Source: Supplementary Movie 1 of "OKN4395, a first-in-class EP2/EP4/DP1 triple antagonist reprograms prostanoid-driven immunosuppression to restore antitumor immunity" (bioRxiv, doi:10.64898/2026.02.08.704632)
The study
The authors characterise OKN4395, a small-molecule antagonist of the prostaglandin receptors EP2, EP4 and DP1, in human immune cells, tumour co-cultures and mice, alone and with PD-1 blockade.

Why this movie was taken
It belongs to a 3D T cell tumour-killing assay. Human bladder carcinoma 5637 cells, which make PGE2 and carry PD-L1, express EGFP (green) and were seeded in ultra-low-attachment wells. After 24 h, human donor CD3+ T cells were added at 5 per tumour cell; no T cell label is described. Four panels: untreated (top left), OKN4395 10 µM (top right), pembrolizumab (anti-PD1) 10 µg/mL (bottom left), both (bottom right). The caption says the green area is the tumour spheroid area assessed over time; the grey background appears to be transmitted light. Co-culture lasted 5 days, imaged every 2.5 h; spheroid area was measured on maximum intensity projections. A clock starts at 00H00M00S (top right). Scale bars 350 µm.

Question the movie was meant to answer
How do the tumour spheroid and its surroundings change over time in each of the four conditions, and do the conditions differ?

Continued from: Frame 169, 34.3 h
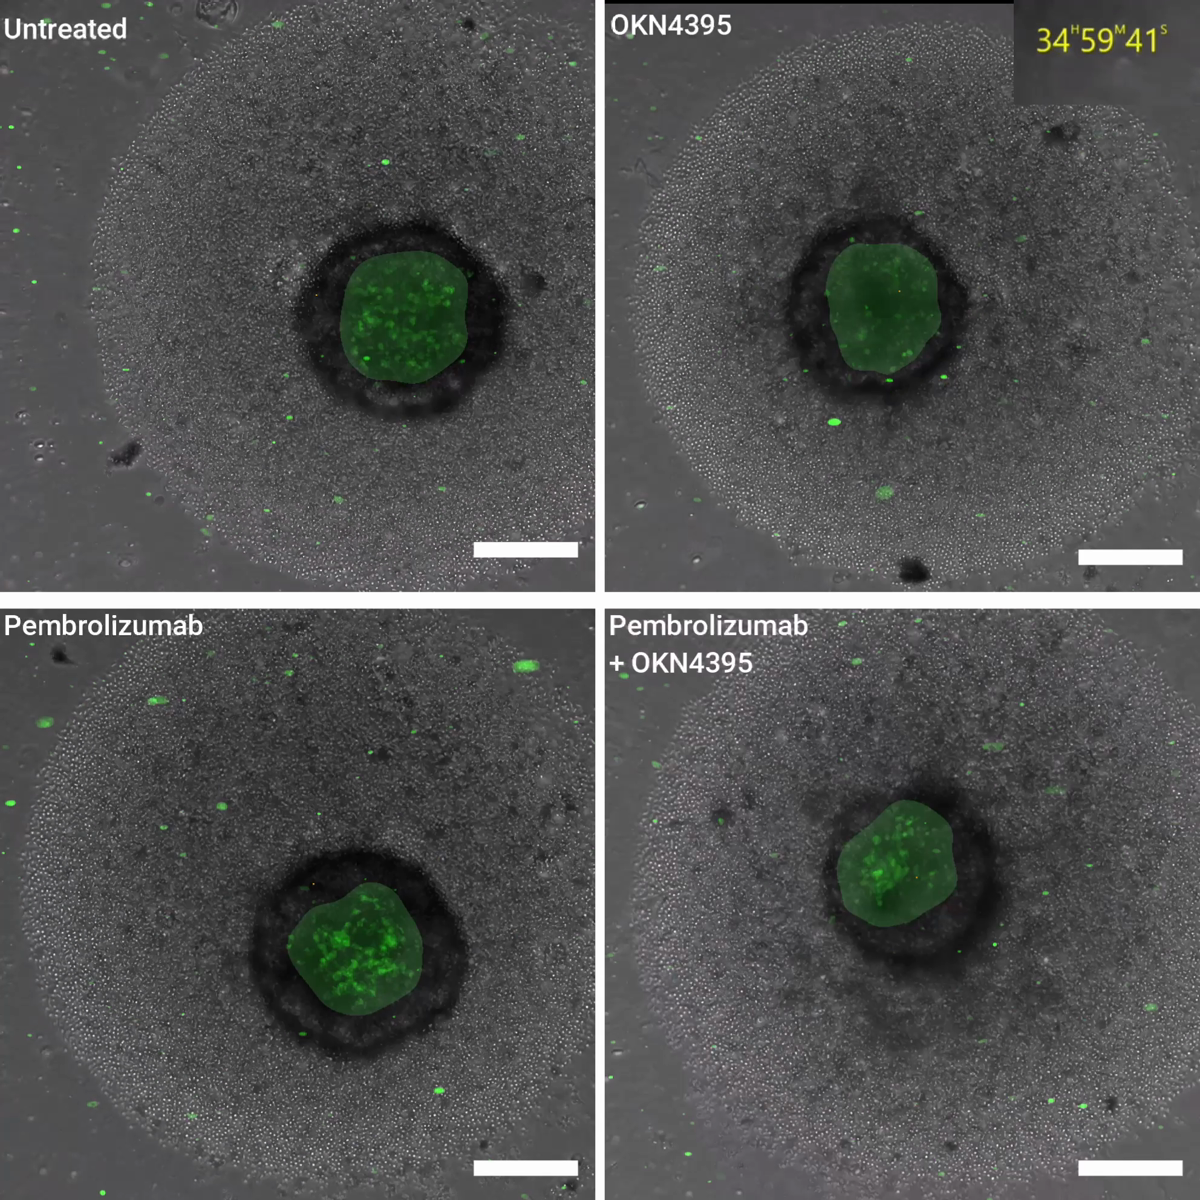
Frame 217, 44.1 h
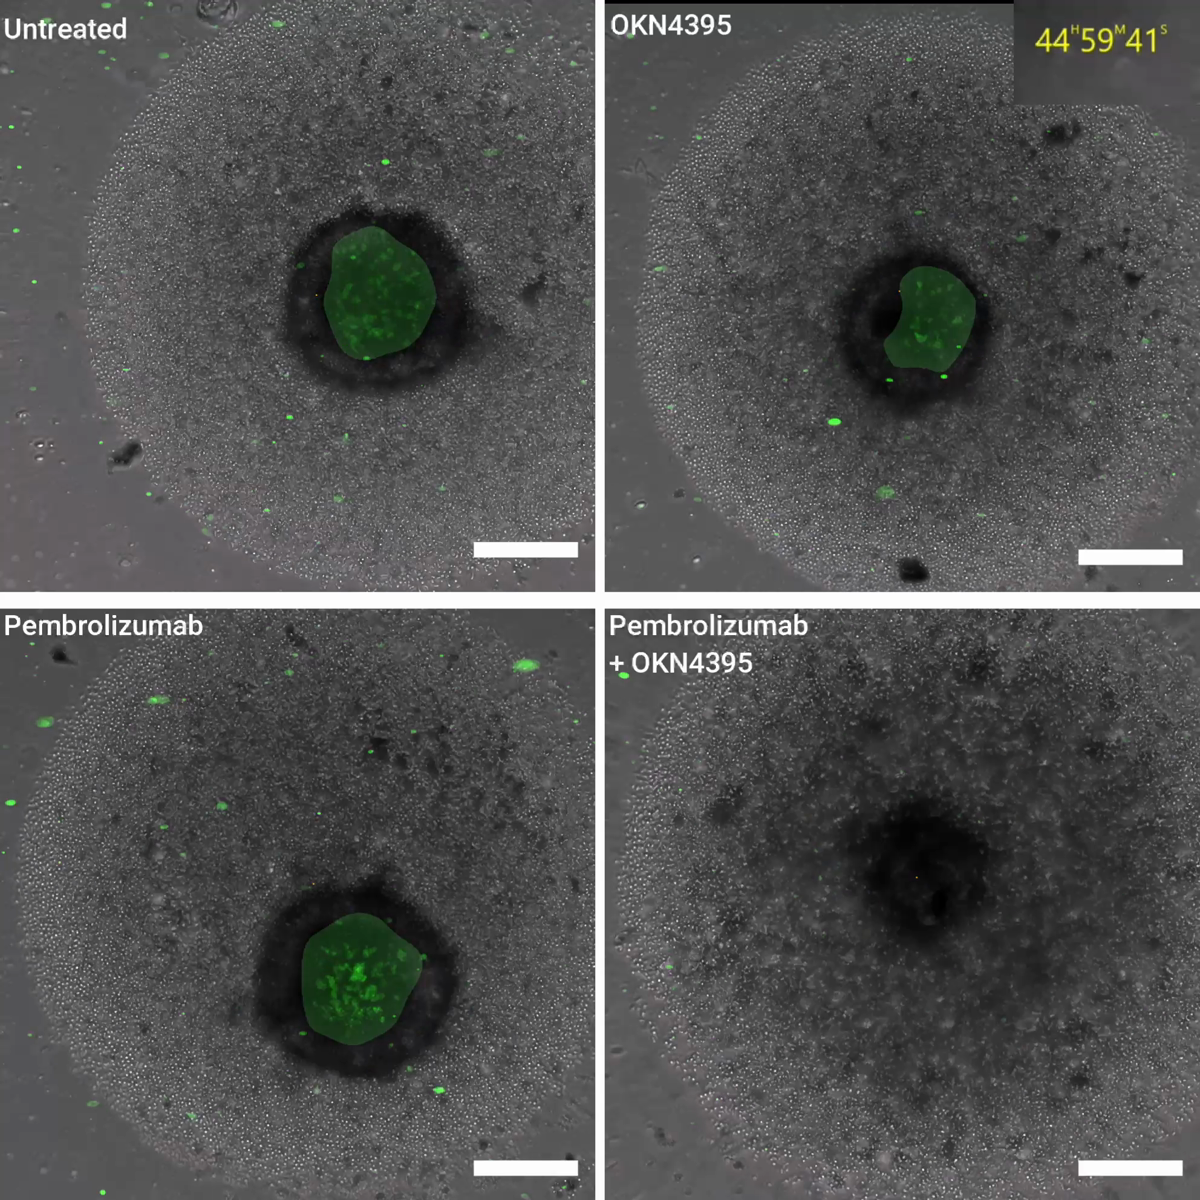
T cell attack now appears to be eroding the tumours in both OKN4395 wells. With OKN4395 alone, the dark body narrows from about 630 to 550 µm and the EGFP area falls by roughly 40%, with a deep notch opening on one side by 45 h on the clock. Local T cell killing could have removed that patch, while loose EGFP-positive objects nearby stay bright, arguing against general bleaching.

The combination tumour goes furthest, narrowing from about 620 to 500 µm. Its EGFP area had already lost roughly a third and its bright cells had dimmed at 42.5 h, when focus was good. The total EGFP loss at 45 h coincides with renewed blur and the disappearance of most loose EGFP-positive objects, so complete killing is not established.

The untreated tumour also narrows, from about 700 to 660 µm, and its EGFP area falls by about a fifth with dimmer cells, perhaps from unassisted foreign-tissue recognition or compaction. Pembrolizumab's EGFP area changes least and its bright cells remain. Dark clumps increase in all sheets, so probable T cell clustering does not require either drug.

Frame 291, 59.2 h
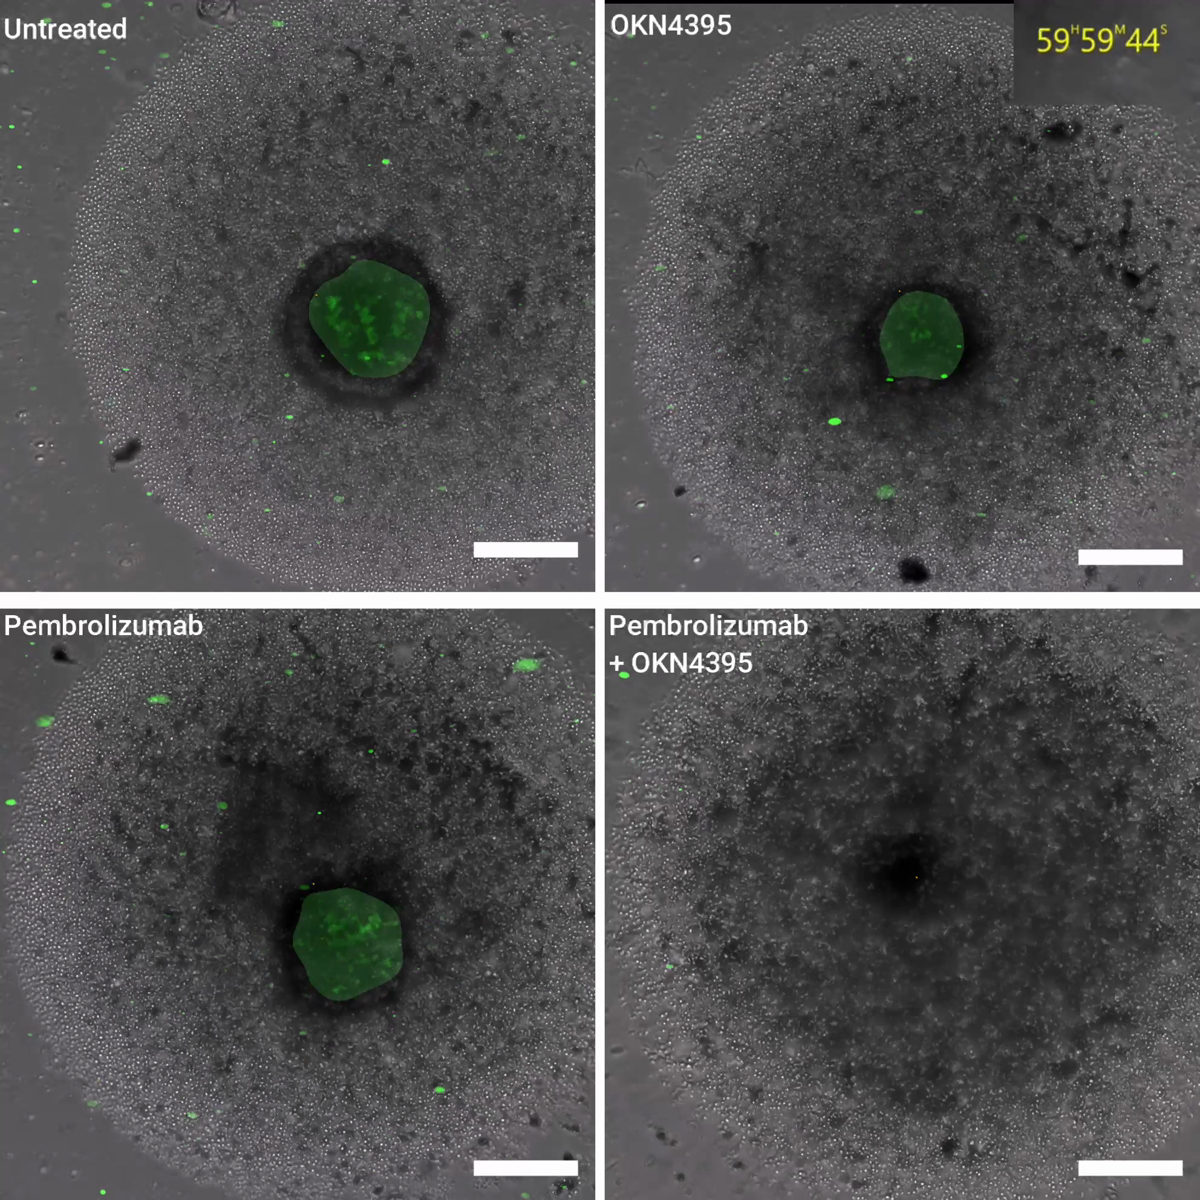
The combination tumour has probably been almost entirely killed. At 50 h on the clock loose EGFP-positive objects come back into view but the tumour does not; the one bright spot over the remnant is a fixed object seen there before. Blur alone therefore cannot explain its lost EGFP. The dark remnant then shrinks to about 310 µm, from about 500, probably dead cells breaking up among T cells.

With pembrolizumab, a dark mass slides off one side of the spheroid by 52.5 h, then spreads and thins by 60 h. The remaining body is about 430 µm wide, from almost 680, but EGFP area falls only about a fifth and bright cells dim slightly. The shed shell was therefore largely EGFP-negative, probably heaped T cells and dead tumour cells, so dark-body width overstates tumour loss.

The OKN4395 tumour keeps shrinking slowly (dark body about 450 µm); its notch closed by 47.5 h, so my reading of a killed patch was probably wrong, and overlying cells may have hidden it. Untreated narrows to about 580 µm but nearly keeps its EGFP area. Dark clumps multiply, especially with pembrolizumab, consistent with T cell clustering.

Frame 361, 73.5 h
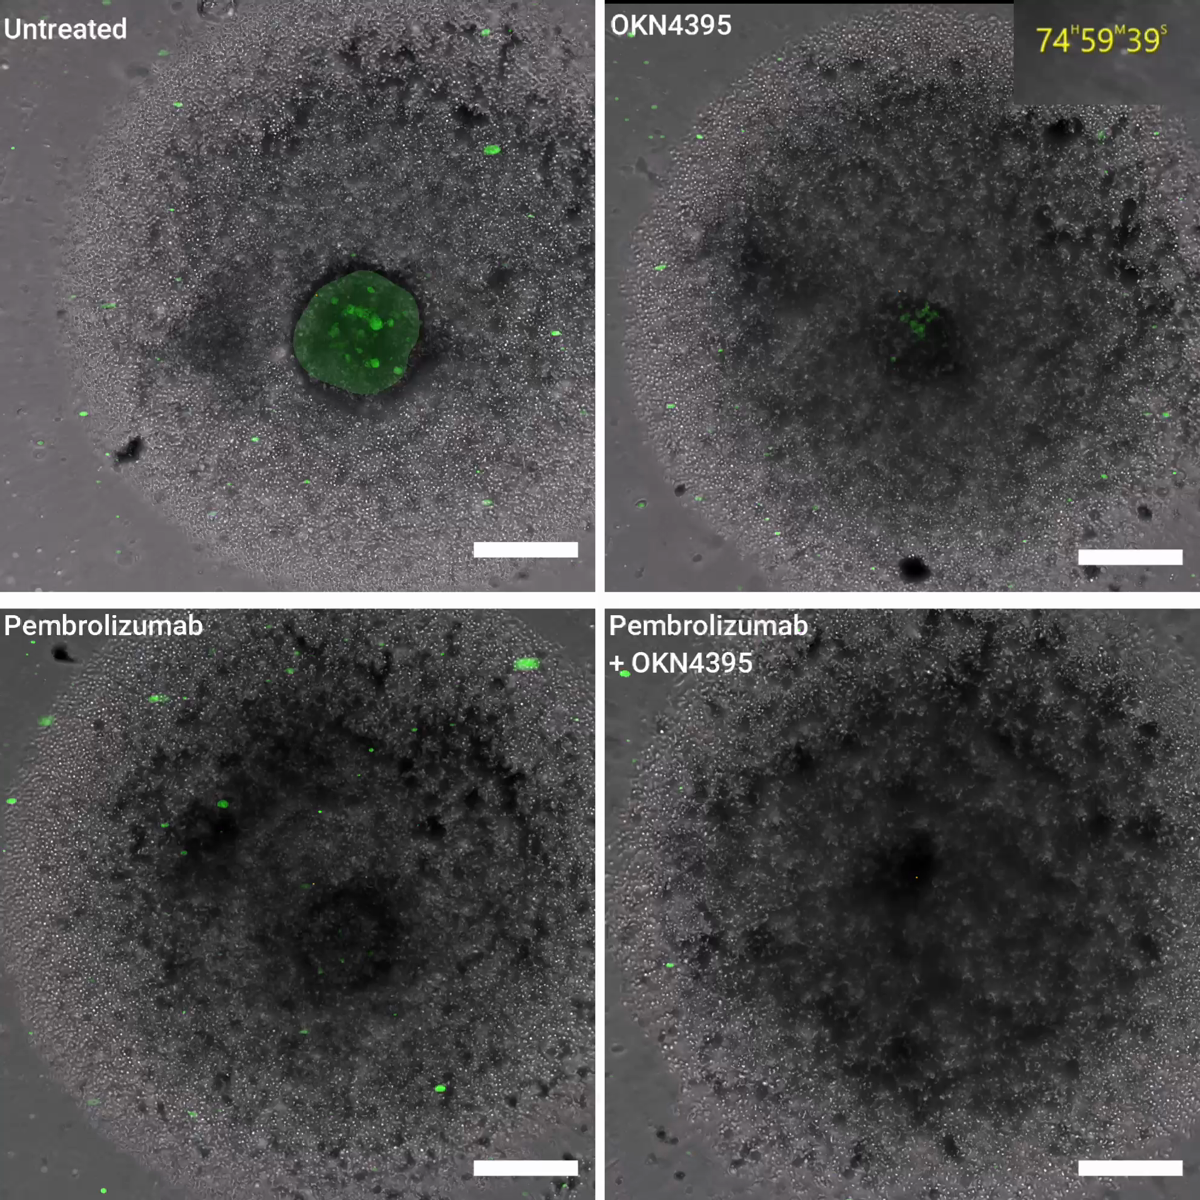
T cells have probably now broken down most of both single-drug tumours, while the untreated one survives. With OKN4395 alone, the measured EGFP area shrinks and then vanishes by 65 h on the clock, yet several dim EGFP-positive cells are still visible in the dark remnant at that moment. They are not visible at 67.5 h, but a few show at 70–72.5 h and a larger group at 75 h. The changes fit cells turning in and out of focus or cover, since objects fixed near the plate are sharp at 65–67.5 h and blurred when the group shows best. Some tumour cells therefore persist, and zero measured area does not mean complete killing.

The pembrolizumab tumour narrows from about 370 to 310 µm with dimming cells, then loses its area between 70 and 72.5 h, leaving faint specks. That sudden end probably reflects gradual EGFP leakage crossing a detection threshold.

The untreated spheroid sheds a dark mass by 65 h; its EGFP area dips to about 350 µm across, then returns to about 400 µm with bright cells. This supports an EGFP-negative shell, shed without drug. No tumour EGFP returns in the combination, where dark clumps multiply, probably clustered T cells and debris.

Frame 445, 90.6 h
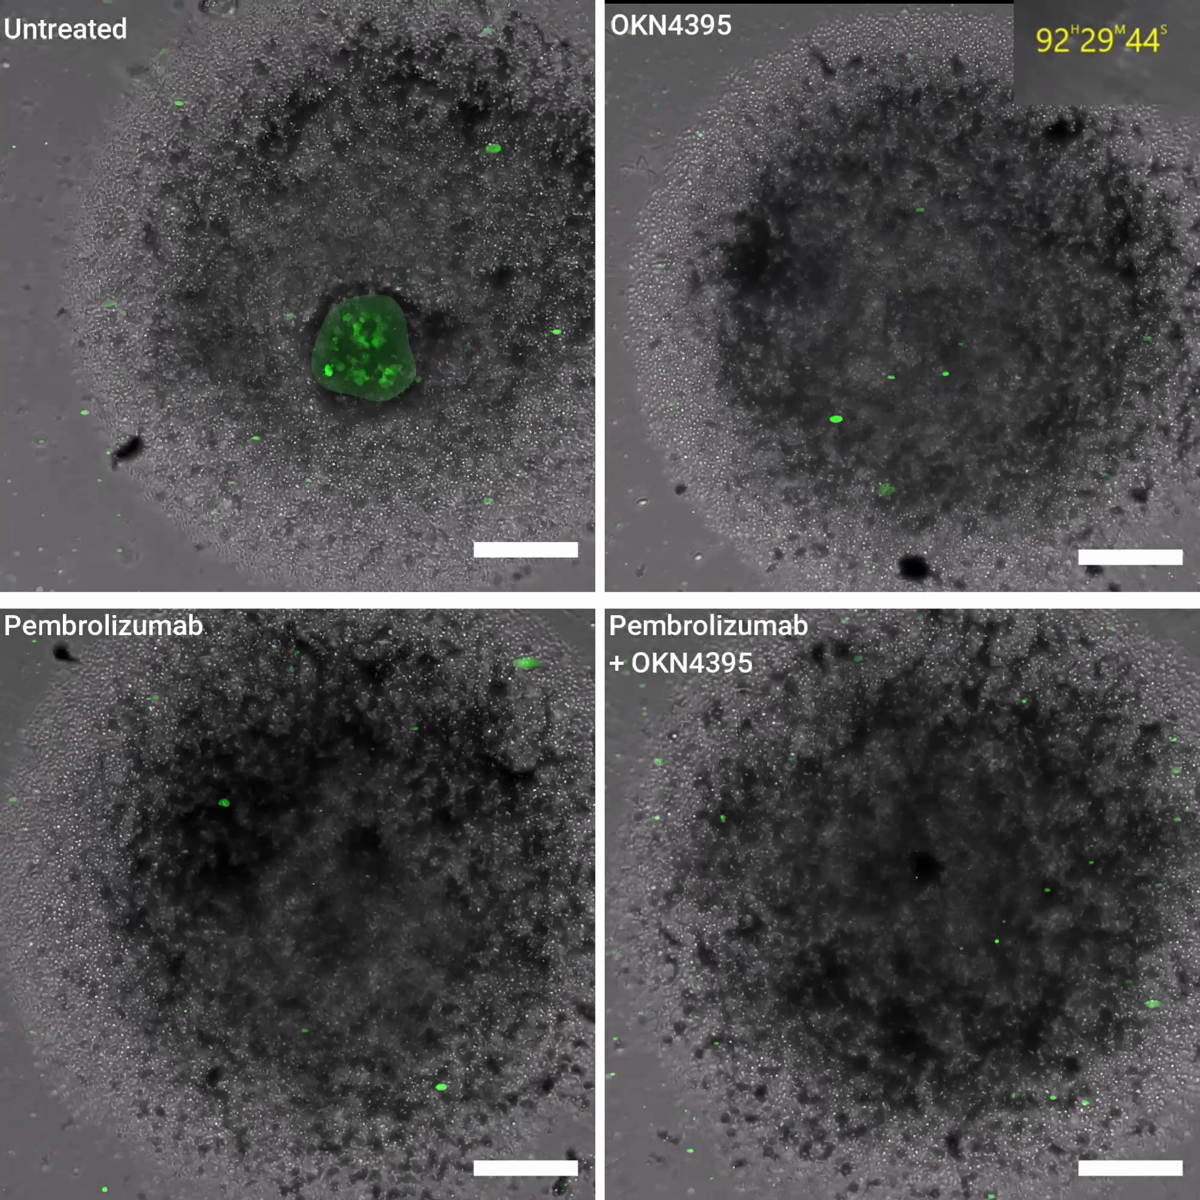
The T cells now appear to be breaking down even the untreated tumour, but more slowly. Between 75 and 92.5 h on the clock, its EGFP area shrinks from about 410 to 350 µm across, losing about a quarter, mostly in one step by 85 h, and its round outline becomes angular. Uneven peeling by T cells is possible, probably through foreign-donor recognition; compaction or overlying cells could contribute. Many bright cells become visible at 77.5 h and persist, so a living core probably remains; their sudden appearance suggests a focus change or thinner cell cover rather than new EGFP synthesis.

In the treated wells, the remnants of the tumours disperse. The EGFP-positive group with OKN4395 is still there at 77.5 h, dimmer and about a fifth of its former area, and traces show at 82.5 and 87.5 h while its dark remnant fades, so a few tumour cells probably survive the breakup. With pembrolizumab the last faint tumour specks show at 77.5 h. The pembrolizumab and combination remnants shrink to roughly 120–150 µm, and no tumour EGFP returns there. Dark clumps merge into broad, rough zones, darkest in the pembrolizumab-containing wells, probably clustered T cells mixed with tumour debris.

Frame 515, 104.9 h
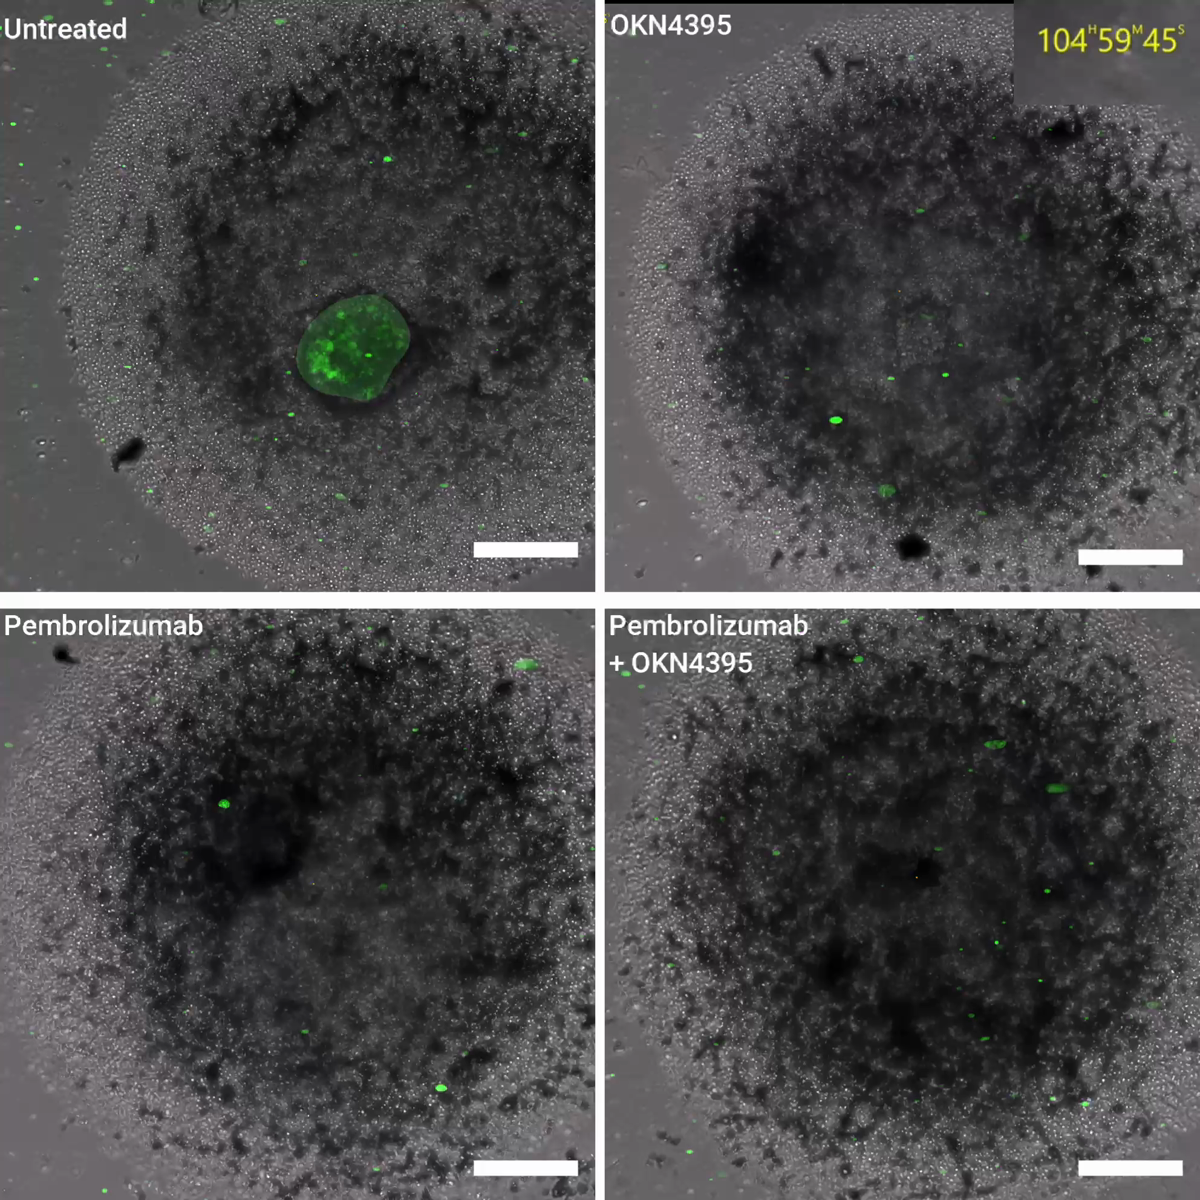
The untreated tumour is now holding its ground: the T cells produce no further net loss of EGFP area between 92.5 and 105 h on the clock. The spheroid stays about 350–380 µm across and its outline rounds up again by 95 h, so the angular shape I attributed to uneven peeling was probably at least partly transient cell cover or mask variation. A shallow notch at 105 h could be similar. EGFP remains throughout the body, suggesting many tumour cells are still intact, and slow killing may be offset by growth or limited by T cell restraint.

With OKN4395, a few faint EGFP-positive cells become visible again by 102.5–105 h at the former tumour site, within a rounded patch of refractile cells. They are probably survivors seen through thinner cover; regrowth cannot be claimed. In the pembrolizumab and combination wells no tumour EGFP returns. The central pembrolizumab remnant disperses by 95 h, while a neighbouring dark mass becomes more compact, probably T cells packed with debris. Loose EGFP-positive objects there vanish and return with focus, so that loss is not killing. The small combination remnant persists without EGFP; two EGFP-positive bodies away from it come into focus exactly where they lay on the first day, so they did not migrate or regrow.

